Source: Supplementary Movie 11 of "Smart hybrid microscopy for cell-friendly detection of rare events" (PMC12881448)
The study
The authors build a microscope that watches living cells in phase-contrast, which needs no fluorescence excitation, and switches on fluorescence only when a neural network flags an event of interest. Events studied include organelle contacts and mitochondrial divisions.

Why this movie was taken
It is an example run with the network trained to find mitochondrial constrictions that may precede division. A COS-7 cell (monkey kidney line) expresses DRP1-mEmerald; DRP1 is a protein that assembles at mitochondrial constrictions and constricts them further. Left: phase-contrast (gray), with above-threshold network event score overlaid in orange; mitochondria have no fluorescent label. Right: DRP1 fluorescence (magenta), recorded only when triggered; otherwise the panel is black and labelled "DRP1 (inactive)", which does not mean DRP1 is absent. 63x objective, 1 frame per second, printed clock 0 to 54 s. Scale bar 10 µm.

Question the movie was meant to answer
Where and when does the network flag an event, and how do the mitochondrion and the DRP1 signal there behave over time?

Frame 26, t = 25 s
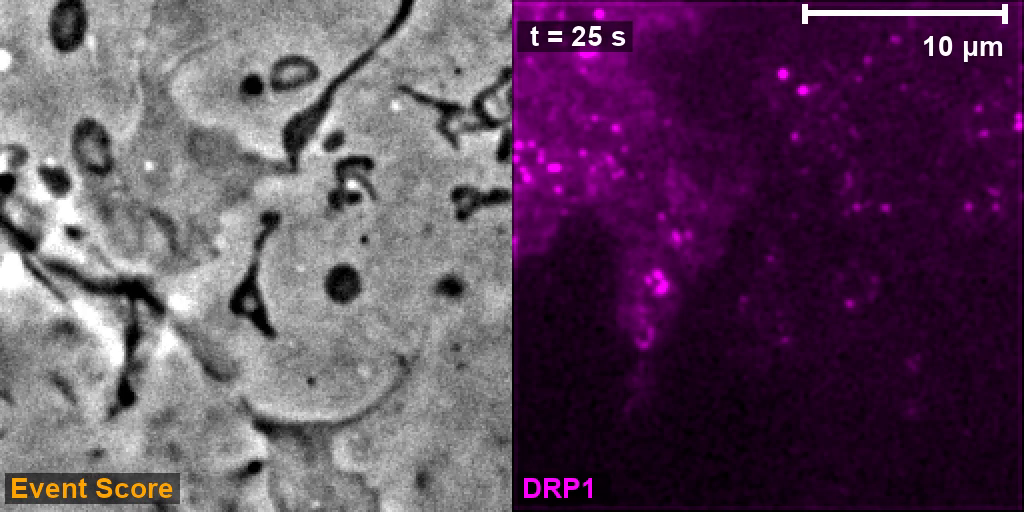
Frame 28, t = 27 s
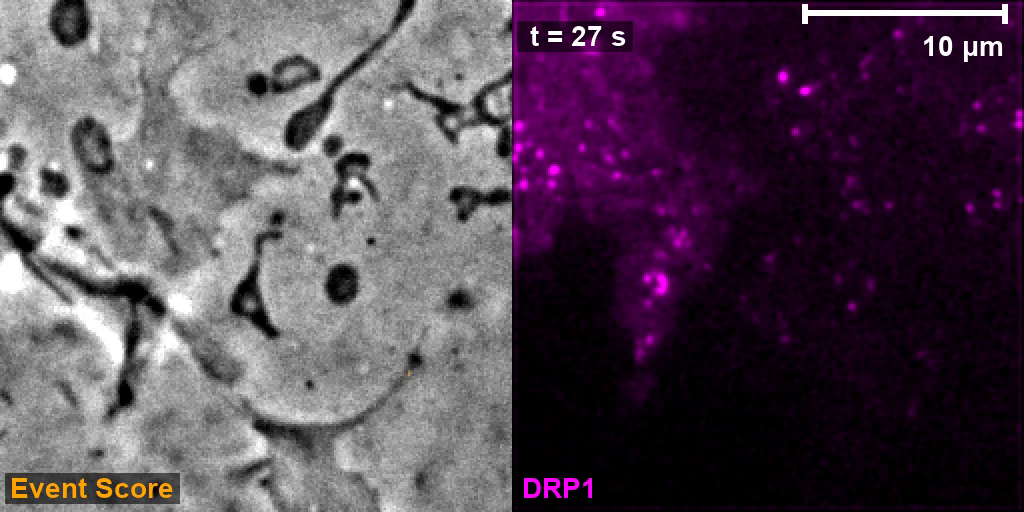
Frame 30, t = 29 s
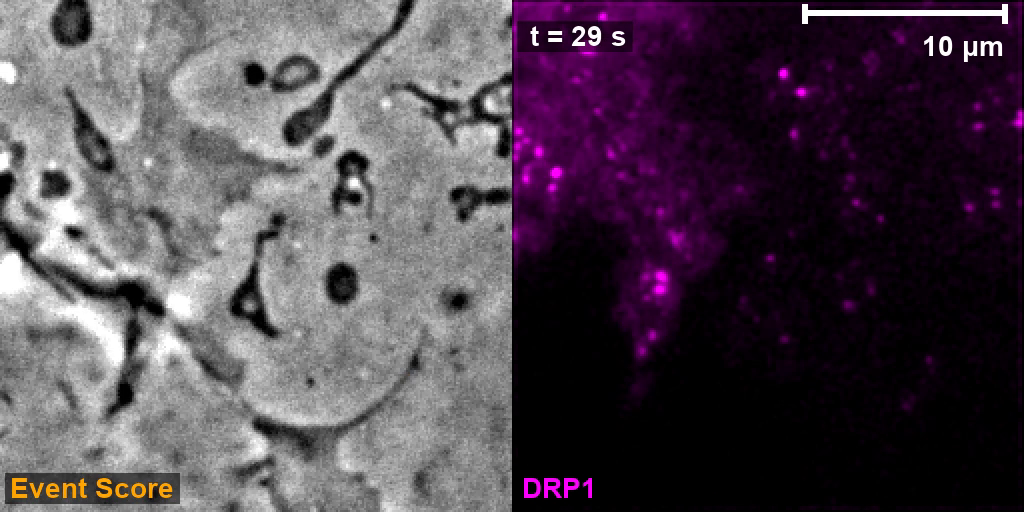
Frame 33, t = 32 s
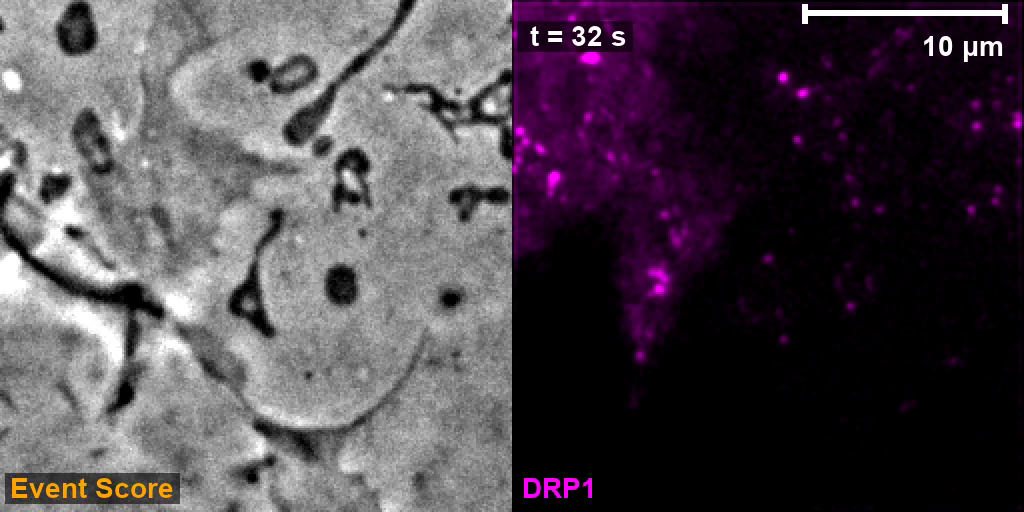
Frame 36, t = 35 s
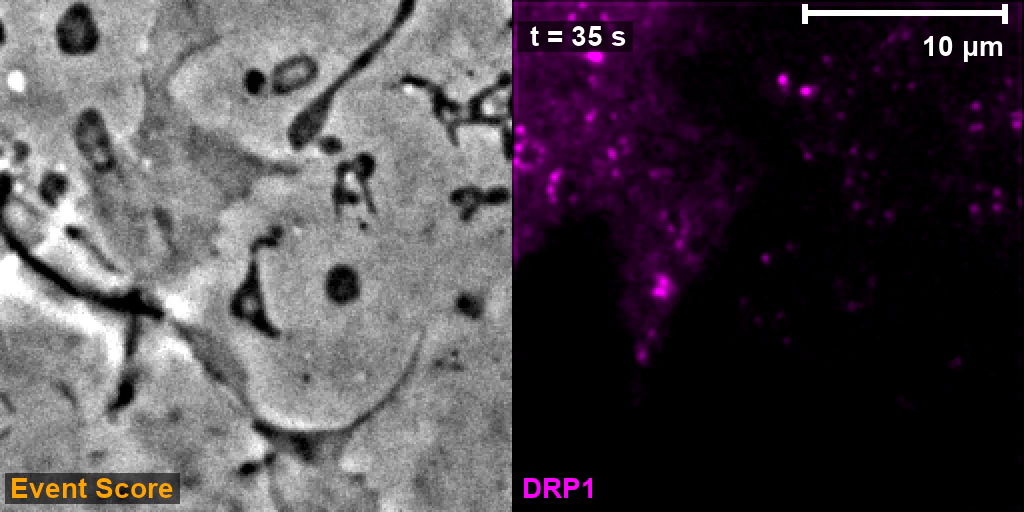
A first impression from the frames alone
Long-lived DRP1 pair on a ring-like organelle, facing a body that comes to touch it. Seen: when fluorescence starts, one of the brightest DRP1 puncta outside the hazy area lies on the ring-like organelle's side facing the dark body, with a second punctum about 1 µm away on its lower edge. Both persist to 43 s with little change. The gap to the dark body narrows, and they touch in the last ~10 s. No neck is visible and nothing is scored. DRP1 here therefore accompanies approach, not separation. Inference: it may mark a contact or pre-fusion site, DRP1 left from an earlier division, or a stalled division on a bridge too thin to see. Known: many DRP1 puncta are unproductive, so idle DRP1 is the dull explanation.

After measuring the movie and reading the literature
Idle DRP1 spots beside a jostling dark body
Two DRP1 spots stay on the edge of one ring-shaped organelle for the 19 frames (about 18 s) in which they can be seen, while a nearby dark body bumps into the ring and leaves again, and similar long-lived spots occur elsewhere in the field with no such body nearby.

DRP1 is the protein that tightens around mitochondria before they divide, but tagged DRP1 also forms many spots that divide nothing. The question was whether two bright spots on one ring-like organelle mean something different because a dark round body comes to touch the ring beside one of them. Several tests needed for that claim cannot be passed here: the two channels could not be registered independently, the organelles carry no identifying label, and DRP1 was not recorded during the last 11 frames.

The spots are real. Both are present in 19 of 19 fluorescent frames, about 1.2-1.3 µm apart, at the ring's outer edge. They do not travel with the body: their scatter relative to it is several times that relative to the ring.

The described approach is not right. The organelles are apart in 18 of 18 early frames, touch in 7 of 7 frames before fluorescence starts, in 8 of 19 fluorescent frames, and in 11 of 11 final frames. Stricter and looser thresholds change the counts but not the order of events. Between touches the gap reopens to 0.79 µm. The body moves about six times faster than the ring. Steady brightness cannot be claimed, because the spots are saturated and the display seems rescaled or clipped.

Long life does not need such a neighbour. In the right part of the field, ten other spots last as long at or beside dark structures and lie 3.2-8.9 µm from any round black body. Against my reading, the facing spot points at the body within 31 degrees in every fluorescent frame, and the longest touch comes last. Two spots at this spacing would face it by chance about one time in three, so a single pair says little.

The body's identity is open. A lipid droplet or vesicle is favoured: 4 of 6 similar bodies in Movie 1 carried PLIN5, and Fig. 2e-f shows similar neighbours. But compact black spots in the TMRE movie carried mitochondrial signal.

The best explanation is idle or left-over DRP1 with incidental contacts. What activity the spots have, and why they formed, is untested. The nearest known paper, PMC4755738, shows that stable DRP1 spots need not cause division and remain on new ends; PMC7479153 shows that GFP-tagged DRP1 resists disassembly. The source paper reports DRP1 on daughter tips but not this ring. What remains is one incidental neighbour, so interest is low.

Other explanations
(1) DRP1 left by an earlier division between body and ring: about 20%, a sub-case of the best explanation. For: P1 faces the body in 19/19 frames; such residue is known and in the source paper. Against: 0/18 touching at the start, no division seen, and the body may not be a mitochondrion.
(2) Stalled division on an invisible bridge: about 5%. Against: gap up to 0.79 µm and contact at varying angles. A thin thread is not excluded.
(3) Contact or pre-fusion mark: about 5%. For: P1 faces the body in 19/19 frames, and the longest touch (11/11 frames) comes at the end. Against: 10 equally persistent puncta have no such partner; P2 has none; the body also docks at up to 216 degrees, away from P1's last seen range; no fusion seen by 55 s.
(4) Channel offset: puncta lie 0.06-0.49 µm outside the wall centre, which could be edge position or partly an offset; my registration test failed. Cannot tell.
(5) Different heights with overlap in projection: cannot tell from one plane.

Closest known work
Nearest: PMC4755738 (opened): GFP-Drp1 in U2OS; stable puncta need not lead to fission; mean lifetime of bright puncta 64 s; Drp1 remains on new ends. Same: persistent puncta with no division. Differs: mitochondrial marker present, and no round organelle beside the punctum. What is left as new is only the incidental neighbour, for one pair.
PMC7479153 (opened): GFP-tagged Drp1 puncta resist disassembly, some probably trapped and non-productive. Differs: mEGFP construct, MEFs.
PMC13364638 (opened): mEGFP-DRP1 scans mitochondria, stalls at constrictions, may be trapped at tips. Differs: motion and division followed.
PMC12881448 (source, opened): contacts of round organelles with mitochondria, and DRP1 on daughter tips, but not together.
PMC8429648 (abstract only): lysosomes recruited to division sites; differs, division follows. PMC9725753 (abstract only): fission and fusion machinery share ER nodes; no fusion here.

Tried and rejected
Single steady approach: rejected at all seven thresholds, touches come and go. P1 travelling with the body: rejected. P1 brightness change on contact: none seen, but saturated, so not a real test. Registration by darkness under puncta and by subregion shift: failed, no conclusion. Identity of the body from phase darkness: not decisive, its centre is clipped at 0, as in two other mitochondria of the field, while the ring wall is 0.2. DRP1 on the far side of the body: 22.5 against local median 15.7; slightly raised, which is against a DRP1-free body, but blur from P1 may explain it; not claimed. A random-position baseline for the distance of puncta to dark structures was not run.

